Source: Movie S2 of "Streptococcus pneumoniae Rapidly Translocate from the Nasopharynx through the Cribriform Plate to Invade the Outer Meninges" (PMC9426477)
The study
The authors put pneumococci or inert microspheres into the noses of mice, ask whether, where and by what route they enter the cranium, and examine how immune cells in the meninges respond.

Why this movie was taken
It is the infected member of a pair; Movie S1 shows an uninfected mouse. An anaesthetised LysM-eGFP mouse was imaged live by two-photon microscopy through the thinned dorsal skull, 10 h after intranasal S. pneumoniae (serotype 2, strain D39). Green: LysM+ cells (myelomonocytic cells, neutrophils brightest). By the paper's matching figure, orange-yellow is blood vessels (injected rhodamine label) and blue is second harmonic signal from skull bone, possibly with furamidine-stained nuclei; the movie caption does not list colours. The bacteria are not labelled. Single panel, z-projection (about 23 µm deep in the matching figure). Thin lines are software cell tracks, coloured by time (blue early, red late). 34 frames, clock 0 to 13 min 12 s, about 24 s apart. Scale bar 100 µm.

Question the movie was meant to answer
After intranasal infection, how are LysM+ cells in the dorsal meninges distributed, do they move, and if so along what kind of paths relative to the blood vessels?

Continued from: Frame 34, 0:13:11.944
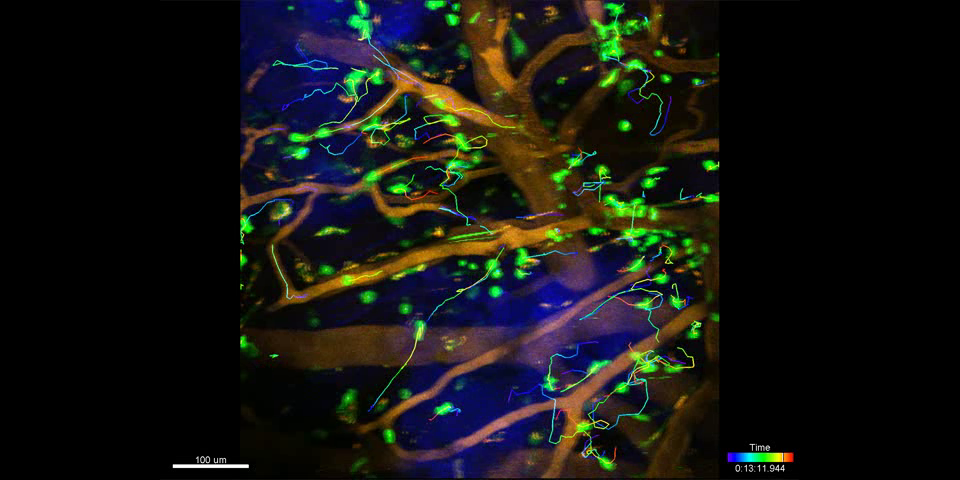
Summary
The dorsal meninges combine vessels that carry leukocytes with tissue that leukocytes can explore. LysM+ cells, probably mostly neutrophils, were already plentiful at 0:00. Many kept crawling to 13:12, often about 15–35 µm in 72 s, elongating, rounding and turning as actin-driven cells do.

Brief streaks suggest that blood kept flowing past cells held at the wall. A narrow segment regained plasma dye by 2:48, after a cell that probably plugged it moved. That cell was probably carried to the branch point by 4:00, then turned and crawled back. Another had lingered at the foot of a thin vessel since 0:00, climbed it (6:48), paused (7:36), was probably released by flow (8:23), caught in the central vessel, and crept back along it until 13:12. A cell that lodged in a link between lower vessels at 4:24 stayed to the end.

Between vessels, cells met and parted (10:23–10:47). A dense group near the junction barely dispersed.

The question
The movie answers most of this. LysM+ cells are scattered along vessels and between them, with dense groups. Comparing 0:00, 2:48, 6:48, 9:35 and 13:12 shows clearly that many move while others stay. Paths are mixed: some follow vessels fairly straight (upper vessel, 8:23 to 13:12), some turn or loop between vessels, and some cross them. Opposite headings in one vessel (5:36) argue against flow or one shared gradient directing them all. The projection cannot separate cells inside vessels from those outside. In the authors' uninfected recording, LysM+ cells are several-fold sparser and most visible ones hold position for 22 min while streaks pass in vessels. That suggests infection adds cells and crawling, but it is one mouse each, with dimmer display and slower sampling.

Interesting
Three LysM+ cells use nearly the same line, which crosses the wide lower vessel and ends at the central one. The first reached the central vessel at 8:23 and vanished by the next scan. By 13:12 the last reaches about where the second was at 0:00, each having moved roughly 120 µm. An unfilled capillary draining into the central vessel would explain this best; a matrix fibre or a trail is possible. Labelling endothelium and collagen, with depth-resolved imaging, would test it.

Two cells were swept one way and then crawled back the other, one at about 10 µm/min for over four minutes. In flow chambers, neutrophils rarely crawl upstream unless Mac-1 is blocked (PMC10651737). These may be monocytes, or neutrophils in weak flow; the flow direction is inferred only from the sweeps. Ly6G and monocyte markers with line scans would distinguish these.

The dense group persists while neighbours crawl. It could mark firm adhesion, a local chemokine or bacterial source, or resident cells. Its persistence is clear, its identity is not. Macrophage markers, labelled bacteria and integrin blockade would help, with more uninfected mice.

